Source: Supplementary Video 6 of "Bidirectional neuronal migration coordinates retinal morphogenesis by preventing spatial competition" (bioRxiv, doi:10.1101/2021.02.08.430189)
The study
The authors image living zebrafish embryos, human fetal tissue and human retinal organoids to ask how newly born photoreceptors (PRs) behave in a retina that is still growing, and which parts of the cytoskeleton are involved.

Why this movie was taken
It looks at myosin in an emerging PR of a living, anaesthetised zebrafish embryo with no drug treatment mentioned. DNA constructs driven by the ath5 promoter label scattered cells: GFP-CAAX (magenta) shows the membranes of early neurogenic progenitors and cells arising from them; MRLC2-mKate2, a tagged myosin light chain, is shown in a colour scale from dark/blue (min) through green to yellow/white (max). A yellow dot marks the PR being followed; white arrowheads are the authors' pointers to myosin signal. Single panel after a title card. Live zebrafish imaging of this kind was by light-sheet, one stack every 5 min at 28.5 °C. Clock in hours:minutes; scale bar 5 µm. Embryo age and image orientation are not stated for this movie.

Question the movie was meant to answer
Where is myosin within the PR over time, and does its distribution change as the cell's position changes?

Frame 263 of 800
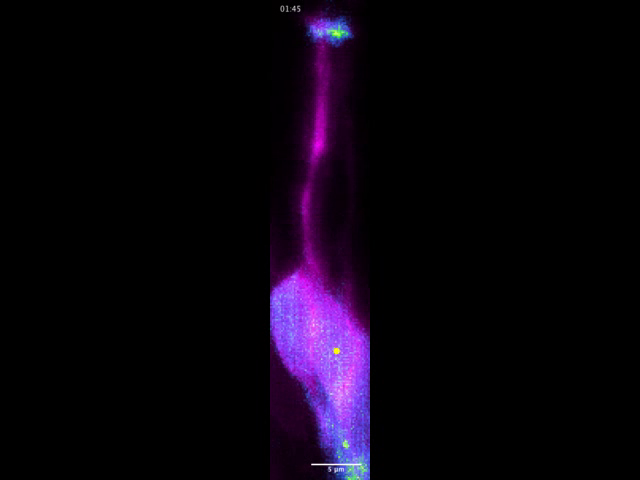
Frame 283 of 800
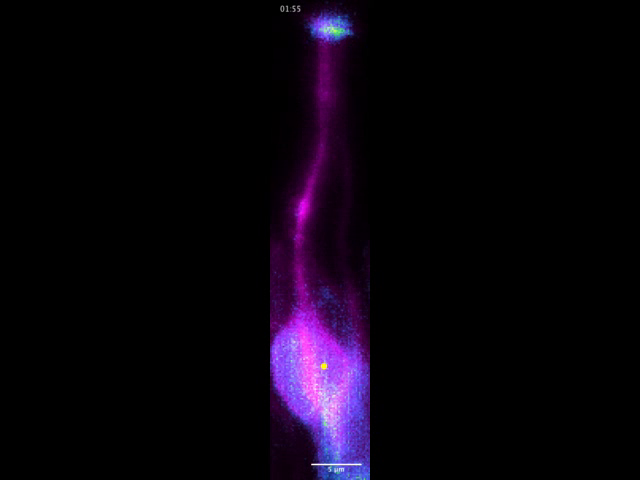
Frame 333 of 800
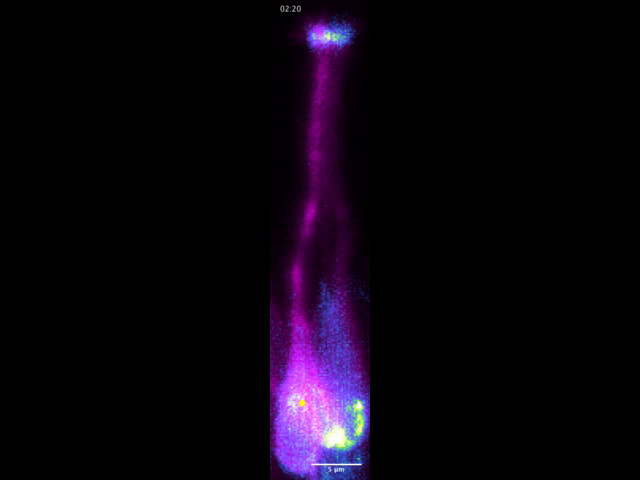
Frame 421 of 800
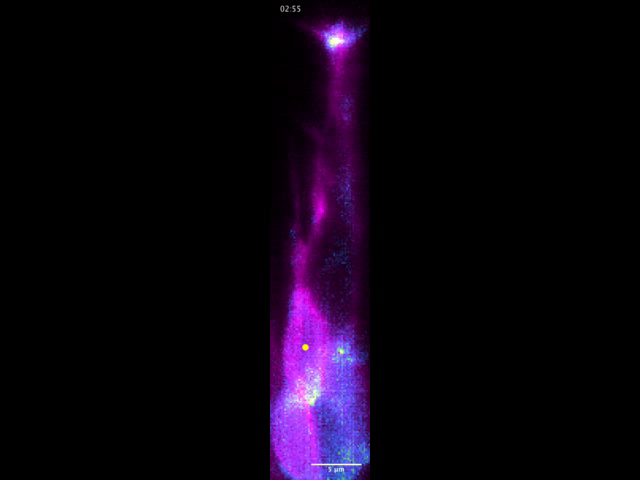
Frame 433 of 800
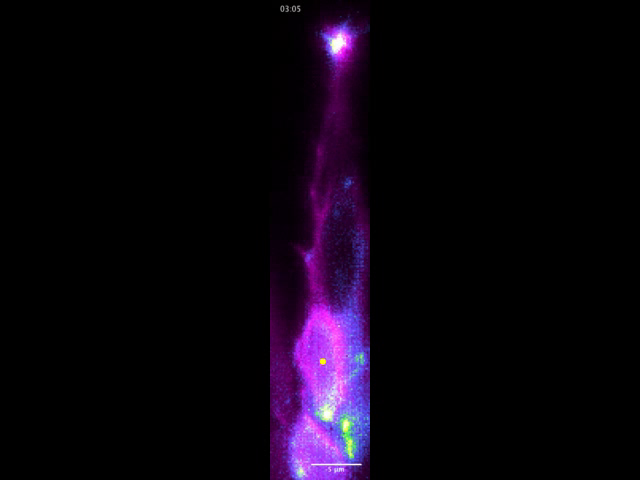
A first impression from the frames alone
Basal myosin builds up before the photoreceptor reverses, so myosin polarity may switch before direction does. Seen: during descent to 01:55 MRLC is mainly at the apical attachment and no lasting cap sits behind the body. From 02:00 a bright patch forms on the basal side of the overlapping bodies, while the cell nearly stalls and then makes one last basal step. An arrowed basal patch at 02:30 comes before the fast apical rise seen by 02:45, and the labelled neighbour stays deep. Inference: the turn may be triggered by assembly of a new contractile rear, not by arrival at a boundary, with the two legs using different machinery. Caveat: overlapping cells make ownership of the 02:00-02:25 signal uncertain, and only one turn is seen.

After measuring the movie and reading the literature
Basal myosin appears while the photoreceptor is pausing
In the one cell and one turn filmed, myosin light chain gathers at the deep end of a young photoreceptor while it slows, 25-35 minutes before it starts back up, but the amount of basal myosin does not predict its steps, and the source paper already draws most of this.

A newborn zebrafish photoreceptor sinks from the apical surface, pauses, then climbs back. The first reader saw basal myosin appear before the climb and proposed that myosin polarity flips before direction. What can be said rests on one cell and one turn, and the two tests that would establish the claim are missing: ownership of the signal in 3D, and many turns. A third test, run here, did not support it: across this cell's track, basal polarity did not predict movement at any lag within 30 minutes (all p at least 0.23).

Seen: the order of events. The cell sank at 0.45 um/min until 01:30, slowed to 0.11, was deepest at 02:25, then rose. Myosin was basal-biased at 8 of 8 timepoints from 01:50 to 02:25, against 3 of 14 from 00:30 to 01:35. The build-up leads the turn by 25-35 minutes, depending on threshold. Equally bright membrane pixels show the same basal excess, so overlap alone is an unlikely cause. The 02:00 patch lies within the followed cell's basal tip.

Against it: the brightest spots at three timepoints extend into a GFP-poor neighbour. A bright patch also formed where cells overlap during descent, although on the apical side. A weaker basal excess at 00:40 was followed by more descent. Part of the last basal step is dot placement.

Untested: cause. Slowing came 15-30 minutes before the patch, so the patch did not start it. Basal bias also persisted through 02:45-03:10 with almost no movement, so it is not sufficient. Myosin's need for the return comes from the authors' Blebbistatin and Rockout experiments, which do not address timing. Whether a deep boundary matters is not tested.

The source paper holds most of this: basal myosin on the return, a basal pause, different machinery for each leg, and a schematic with actomyosin behind the nucleus at the deepest point. Its second plotted cell is mixed: basal myosin about 85% five minutes before the deepest point, about 28% at it. Fig. 4C skips this cell's build-up, and myosin was quantified only during apical migration. The nearest separate paper opened, on retinal progenitors, already places active myosin basal to apically moving nuclei (PMC2791877).

Left as new is one unreplicated interval in one cell. Singly labelled cells with a nuclear marker, followed through the pause, would decide whether slowing, basal myosin and return come in that order.

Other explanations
1. Signal from the GFP-poor right-hand cell or the sister (0.25 as main source at 02:00-02:25). For: saturated spots run outside the magenta body at 3 timepoints, 02:05, 02:20, 02:25, and that cell has bright spots later. Against: the 02:00, 02:10 and 02:15 patches are inside the magenta bodies. Projection cannot settle it.
2. Summed thickness of overlapping cells (0.15). For: the authors quantified sum projections (the movie's projection is not stated) and a patch formed in overlap at 01:10-01:20. Against: a check control; its magenta proxy marks membrane, so it is imperfect.
3. Basal myosin follows slowing or compression and does not cause the turn (0.45 for causality). For: slowing comes first; over the whole track basal polarity does not correlate with motion at any lag from -30 to +30 min (rho 0.04 to 0.42, all p at least 0.23), and from 02:25 the lowest p value is a negative correlation at +15 min (rho -0.55, p 0.04, one of 13 lags, not corrected). Against: Blebbistatin is reported to abolish apical movement, so myosin is needed for the return, which does not test timing.
4. Dot placement: affects the last basal step only.

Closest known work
Nearest: the source preprint 10.1101/2021.02.08.430189, opened. Same cell, same basal enrichment, same two-machinery model. Left as new: only the 25-35 min interval, in 1 cell.
PMC2791877 (Norden 2009), passages opened: activated MRLC2 dots just basal to apically moving nuclei in zebrafish retinal progenitors; no rapid apical migration with Blebbistatin or BDM. Differs: cycling progenitors, and no timing against a turn in the passages read.
PMC8356022 (mouse rods, 2021), passages opened: apico-basal oscillation, rapid apical movement by dynein 1 without myosin II. Differs in motor and species.
PMC8595366, PMC4289176 and PMC9208757: abstract openings only, not opened; myosin polarity or migration in other cells.
The journal version of the preprint was not found.

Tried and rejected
Missing or spliced timepoints: rejected. General brightening: not supported, apical attachment 98th percentile 0.23-0.32 over 01:25-02:15. Mean basal/apical ROI ratio: dropped, its apical denominator nears zero and a deeper cell enters the basal ROI. Lag correlation of basal polarity with motion: run, no predictive lead found; circular-shift p values, one cell, low power. Ownership filter on bright spots: uninformative, output nearly identical with and without it. Unmixing is unreliable once the green channel saturates (bar above about 0.38), so peak heights were not interpreted and green-only checks were used. No MRLC in the other movies opened.

